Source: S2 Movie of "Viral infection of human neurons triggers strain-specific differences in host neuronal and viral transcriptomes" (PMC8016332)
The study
The authors differentiate human SH-SY5Y neuroblastoma cells into neurons, infect them with one of three HSV-1 strains (F, KOS or McKrae), and examine host and viral RNA, viral proteins and cell morphology.

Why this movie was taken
It is one of four time-lapse series (mock, F, KOS, McKrae) made to look at neuronal morphology over time. This one shows fully differentiated SH-SY5Y cells infected with strain F. The methods give a multiplicity of infection of 10 for experiments of this kind. Virus was applied for 1 hour, then replaced with fresh medium. Single panel, greyscale, described as brightfield, 20X objective, stage-top incubator. There is no fluorescent marker, so virus is not directly visible. The culture contains neuronal cell bodies and the neurites that extend from them. One image per hour for 24 hours (25 frames). No clock or scale bar is visible in the frames supplied.

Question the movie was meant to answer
Do the cell bodies, the neurites or the contacts between cells change in appearance during the day after infection, and if so, how and when?

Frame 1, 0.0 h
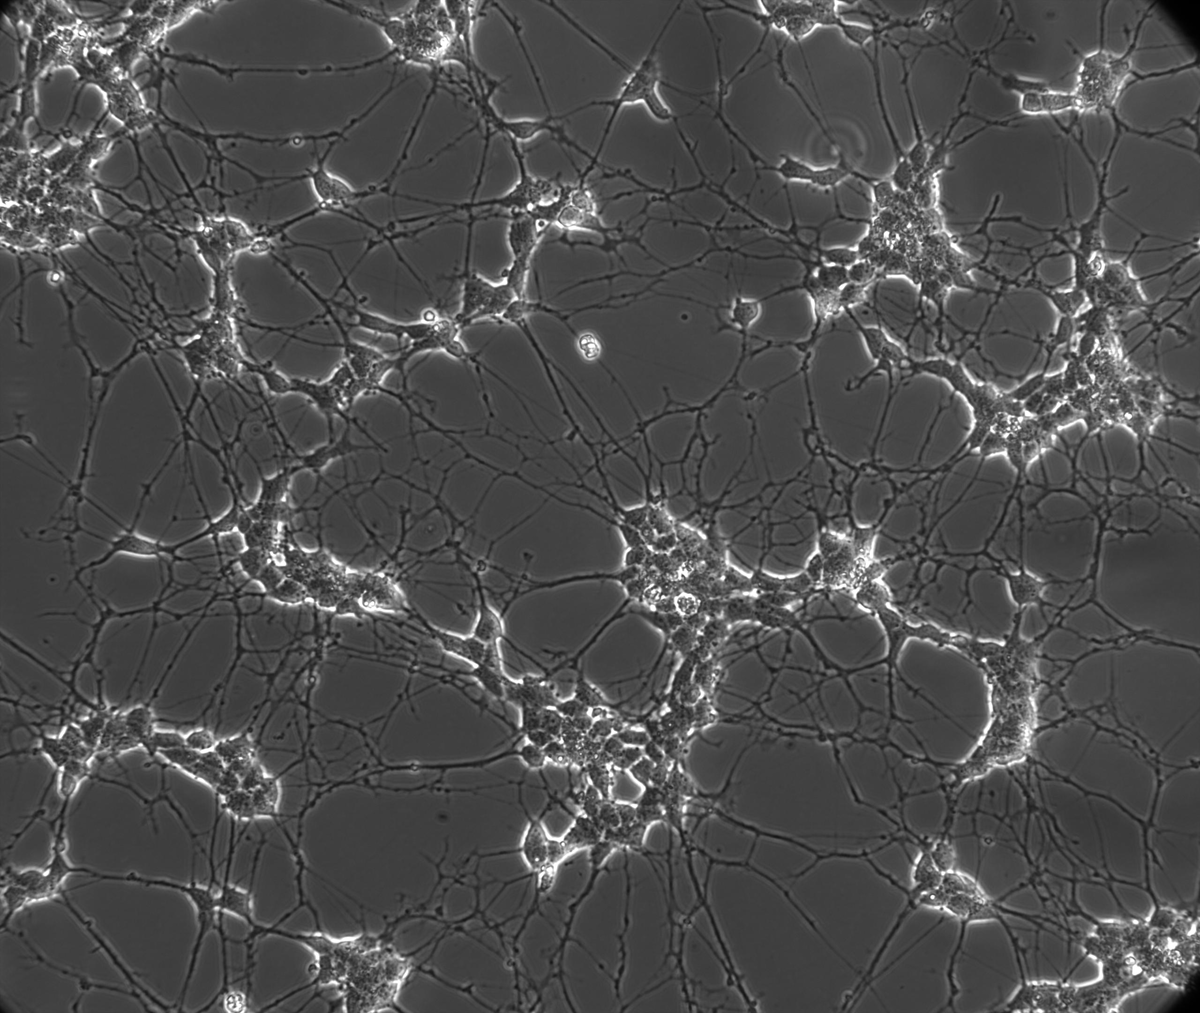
The culture is a network of human neuron-like cells at the start of an HSV-1 strain F infection. Most cell bodies adhere in ganglion-like clusters, joined by cellular bridges and by neurites, while a few spindle-shaped or multipolar neurons sit alone between them. Microtubules and actin normally keep the neurites extended, motors carry cargo along them, and adhesion to substrate and neighbours holds the network under tension. Long, straight neurites, some bundled, and finer branching meshes with small swellings fit that working state, although swellings alone cannot show whether they are synaptic.

In other work, HSV-1 fuses with the cell membrane, its capsids ride dynein to the nucleus, and viral genes are expressed in a cascade while host mRNA is degraded. At a multiplicity of about 10, nearly all susceptible cells should be infected almost together, so the movie asks when this takeover disturbs shape, neurites and contacts.

No clear virus-induced damage is visible yet: somata are flattened and attached, and neurites are largely continuous. The few small, rounded, refractile bodies are probably dead or loosely attached cells, common in such cultures. Virus may already be inside, but unlabelled phase-type contrast cannot show it, so this frame is the baseline.

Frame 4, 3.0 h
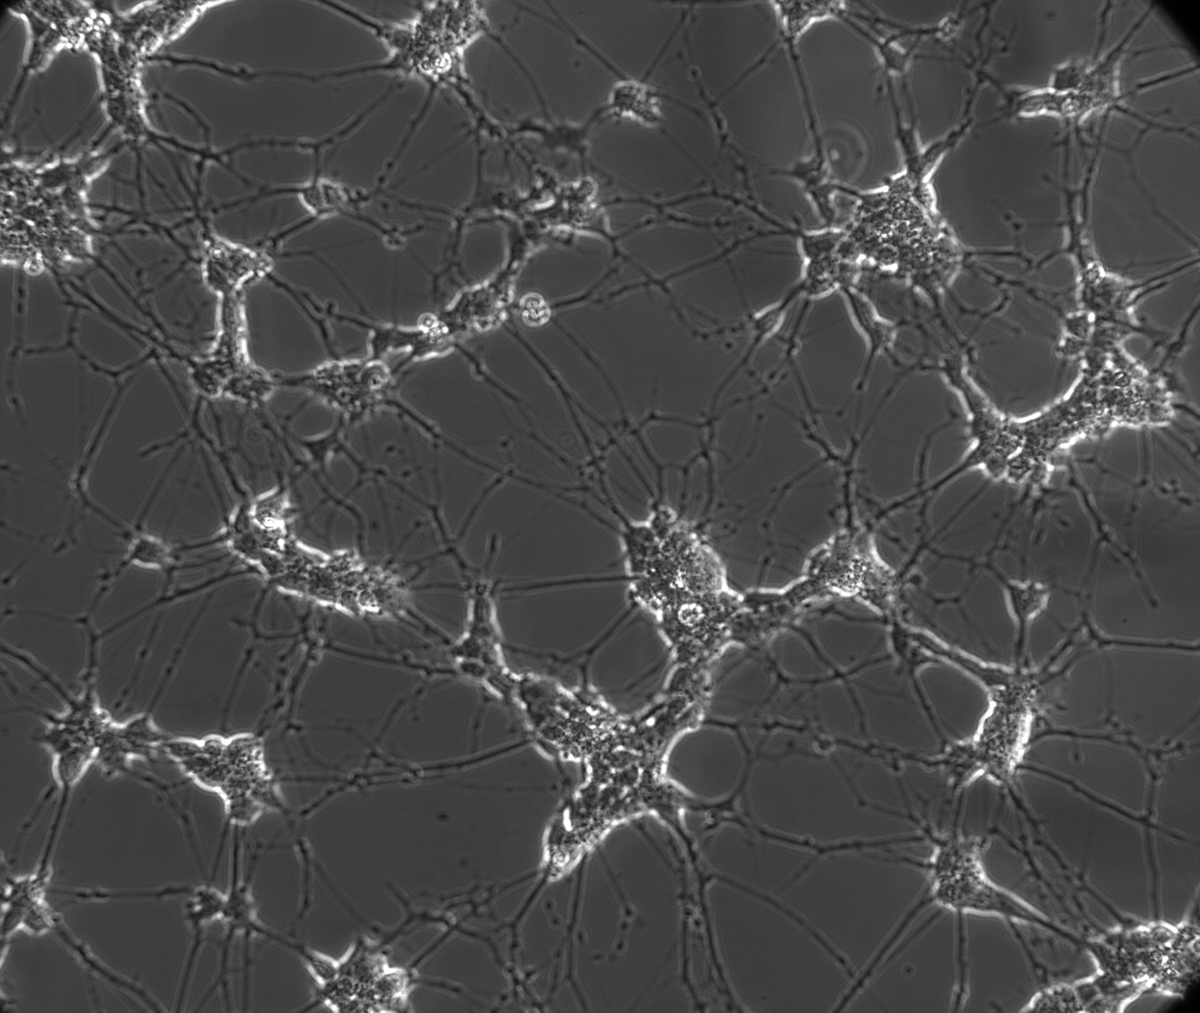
The neurons are pulling inward: somata are retracting and clusters are compacting while many main neurites stay attached. The gaps inside the large central cluster narrow by 2 h and close by 3 h, and the crescent-shaped cluster shortens. Isolated spindle-shaped neurons also shrink and round up, and one at the end of a cellular bridge draws into a bead by 1 h, then separates from its cluster as that bridge thins and breaks by 2–3 h.

Actomyosin tension is probably overcoming weakened adhesion to the substrate, with taut neurite bundles still acting as anchors. The fine mesh is somewhat sparser, suggesting that thin branches have retracted or merged into bundles, but focus softens over these hours, which hides some branches and blurs boundaries between somata into a granular mass.

The change is visible by 1 h and progresses through 3 h. Mock-infected neurons in the companion series shift and slowly close some gaps too, but keep spread somata and a full neurite mesh, so handling or medium change alone is unlikely to explain this retraction. Entry signalling or early viral proteins could drive it, since both precede most progeny production in other work.

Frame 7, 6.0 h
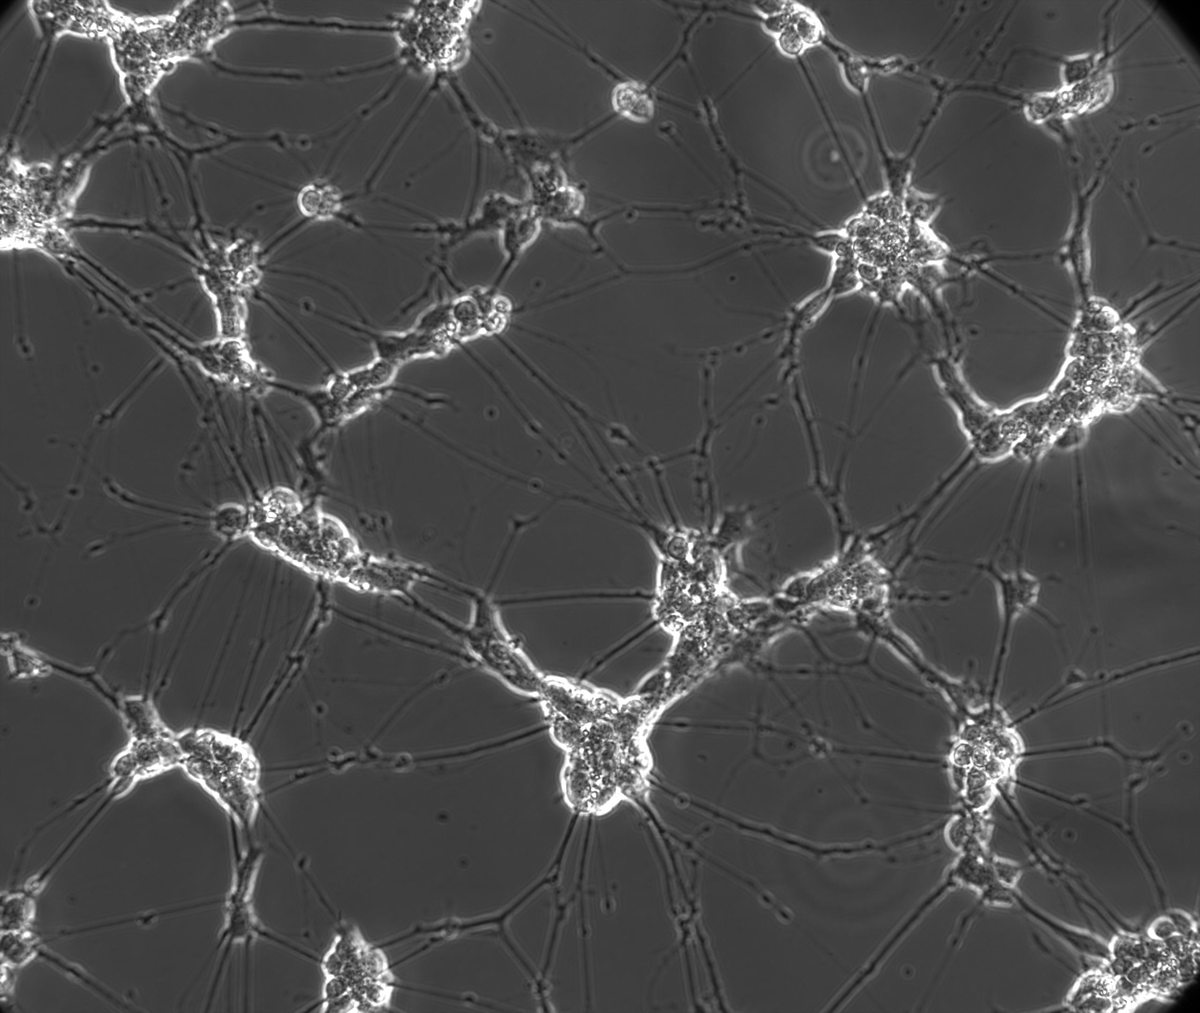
The neurons are now rounding up as well as contracting, while their cell bodies still hold together and the main neurites keep them anchored. Rounded, bright-edged profiles of about soma size appear on the cluster near the right end of the central chain by 4 h, and on most clusters by 5–6 h. The large central cluster draws in its lower tail and closes its side loop. Two isolated bodies, each perhaps a pair of cells, become near-spheres still tethered by neurites.

Substrate adhesion is probably failing faster than cell-cell adhesion, so cortical tension rounds each soma. In other work, HSV-1 remodels actin and adhesions as early genes give way to genome replication and late proteins, which fits this timing but is not visible here. The distinct profiles, some possibly large blebs, argue against widespread fusion, so the earlier blurring probably reflected softer focus as well as crowding.

Fine branches keep disappearing: neurites cover about a quarter less area than at the start, whereas mock neurons lose none in the same hours. Surviving trunks are straight and taut, with swellings, so neurite loss is selective so far.

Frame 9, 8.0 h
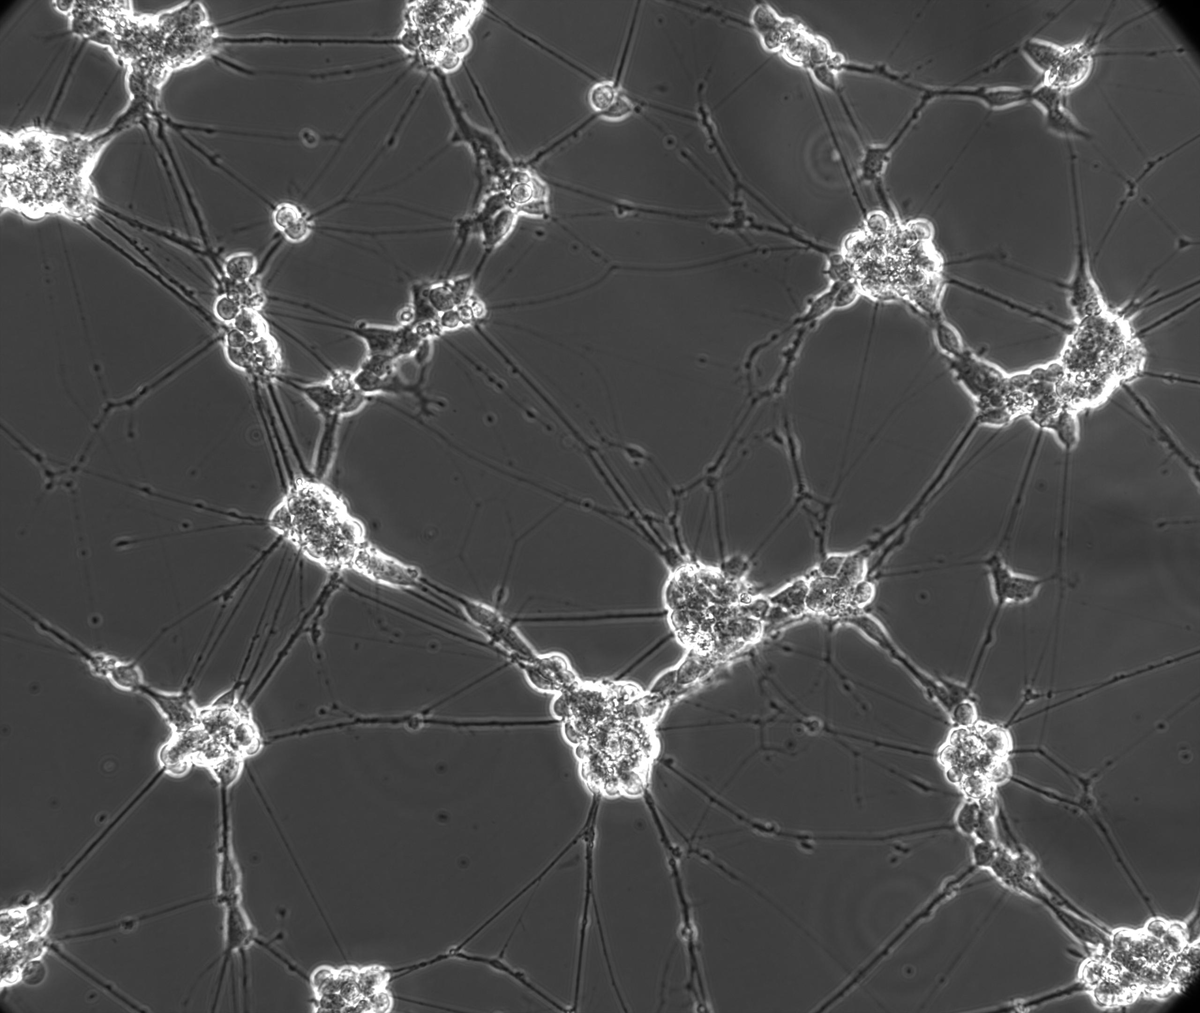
The contracting neurons are now reshaping whole clusters into compact balls, because the somata probably hold each other more firmly than they hold the substrate. The two-lobed cluster at lower left merges into one mass by 7 h. The upper-right cluster loses its spiky, anchored margin and becomes a berry-like ball by 8 h. The column linking two knots at left collapses into a short stack of round cells.

Tension appears to be carried through the surviving neurites: the long neurite from the lower-left cluster to the central one straightens as both compact, and an isolated round body, which now looks like a pair of cells, shifts toward the neighbour it is tethered to. Unsupported fine branches continue to thin out, while the thicker trunks mostly persist.

Rounding is uneven, since some small cells and parts of chains remain angular, perhaps because their anchorage or infection timing differs. In other work, late HSV-1 proteins and progeny accumulate around now. Mock clusters stay flat and angular over the same hours, so the rounding goes with infection, although no viral step is visible. Widespread lysis or detachment is not evident.

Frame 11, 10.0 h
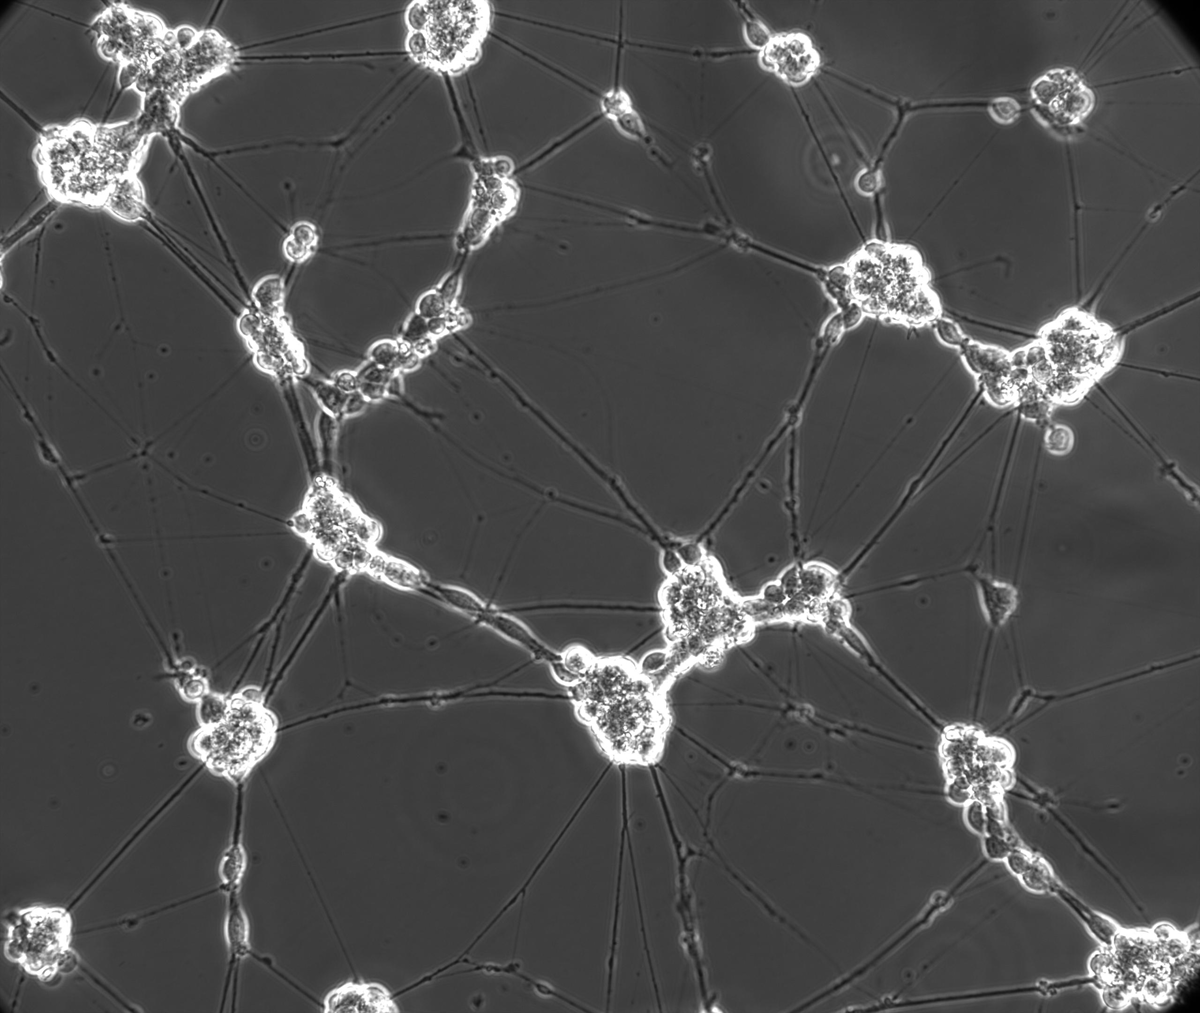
The neurons that had lagged are now rounding too, so the angular holdouts were mostly delayed rather than resistant. The jagged chain left of centre becomes a string of rounded somata, and the small spiky cluster near the upper-right edge is part-rounded at 9 h and a ball by 10 h. Cells along cellular bridges also become separate beads, still threaded on neurites. One lone multipolar neuron shrinks but remains angular. Rounding is not strictly one-way: in one of the isolated pairs, one member draws out into a spindle beside its round partner by 10 h.

Contraction now acts across the network: left-hand clusters shift rightward while the cluster at the far right moves left toward its partner, which stage drift cannot explain. Winding neurites between the right-hand and central clusters straighten into taut trunks with a sharp junction, probably as side attachments release and tension is redistributed. More branches disappear, though merging and focus could contribute.

Bright-edged, separate somata argue against widespread lysis or fusion. Late infection could plausibly be weakening adhesion, since mock networks keep their spread somata and mesh at this age.

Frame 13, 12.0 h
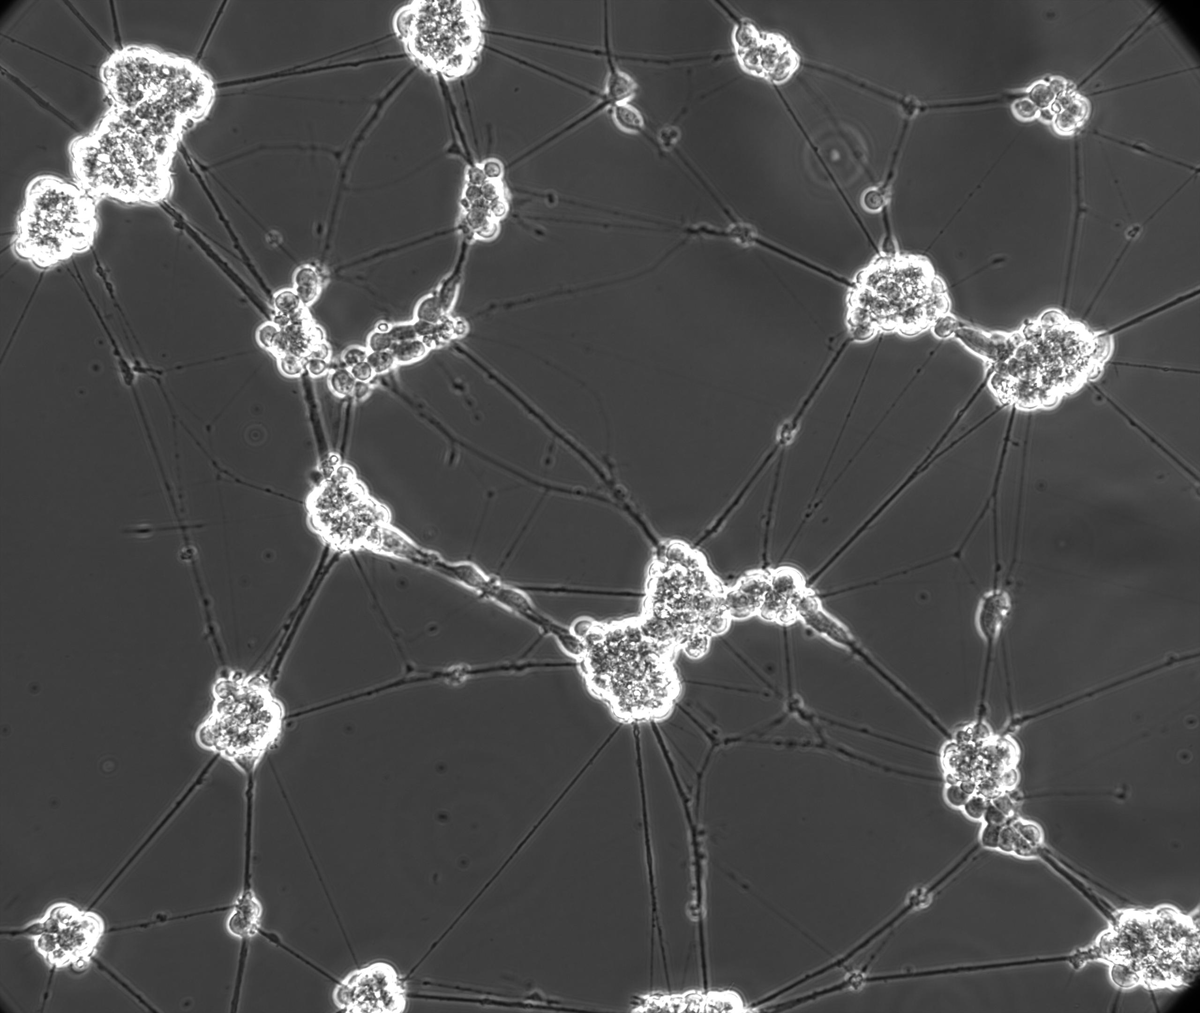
Tethered clusters are now being reeled into contact, so contraction has moved from compacting single clusters to joining neighbours. A cluster outside the field at 10 h enters from the left by 11 h and abuts the upper-left mass by 12 h, as that mass's two lobes consolidate. The bridge between the two central clusters shortens until they touch, the right-hand cluster takes in its tail and a hanging cell, and a small doublet is drawn to the left chain, mostly after 11 h.

Somata probably travel because their tethers shorten and their own adhesion is weak. Several strands below the left cluster gather into fewer, thicker bundles, and the long left-hand neurite shifts sideways, suggesting that its side attachments released. The fine star-shaped mesh there largely vanishes, leaving an isolated segment, so some branches break as well as retract.

The last angular lone neuron is now oval. Main trunks and discrete somata persist, without evident widespread lysis. Neurites now cover about half of their starting area, whereas mock neurites cover at least as much as at the start, so this loss goes with infection.

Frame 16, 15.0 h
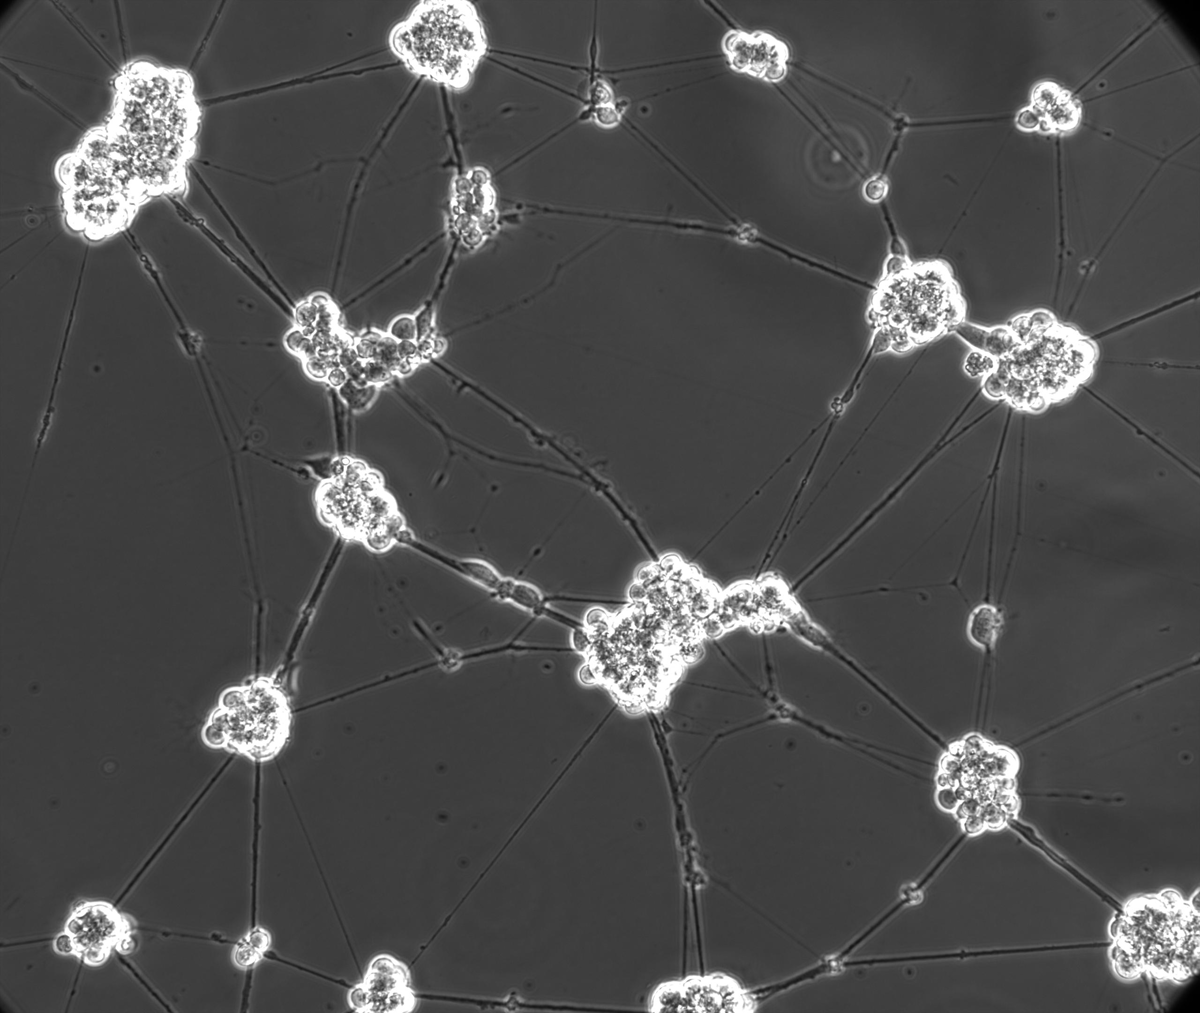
Clusters that had only touched are now coalescing, as the somata pull their contacts wider and round up into shared masses. The upper-left cluster broadens its junction with its neighbour by 13 h, and the pair forms one lobed mass by 14 h. The left cluster and beaded chain meet by 13 h and pack into a V-shaped aggregate by 15 h, while the notch between the two central clusters fills most clearly between 14 and 15 h.

Cell-cell adhesion plus cortical tension probably drives this, with little substrate grip left to resist. Distinct rounded somata still line the margins, so this looks like aggregation rather than syncytium formation, consistent with strain F's usually non-syncytial behaviour in other work.

Parallel neurites zip into thicker trunks, notably below the central mass and toward the right-hand pair, probably because released strands stick together under tension. One neurite below the upper-left mass now appears to end in a thickened tip, suggesting lost anchorage. Most main trunks hold, and widespread lysis is still not evident.

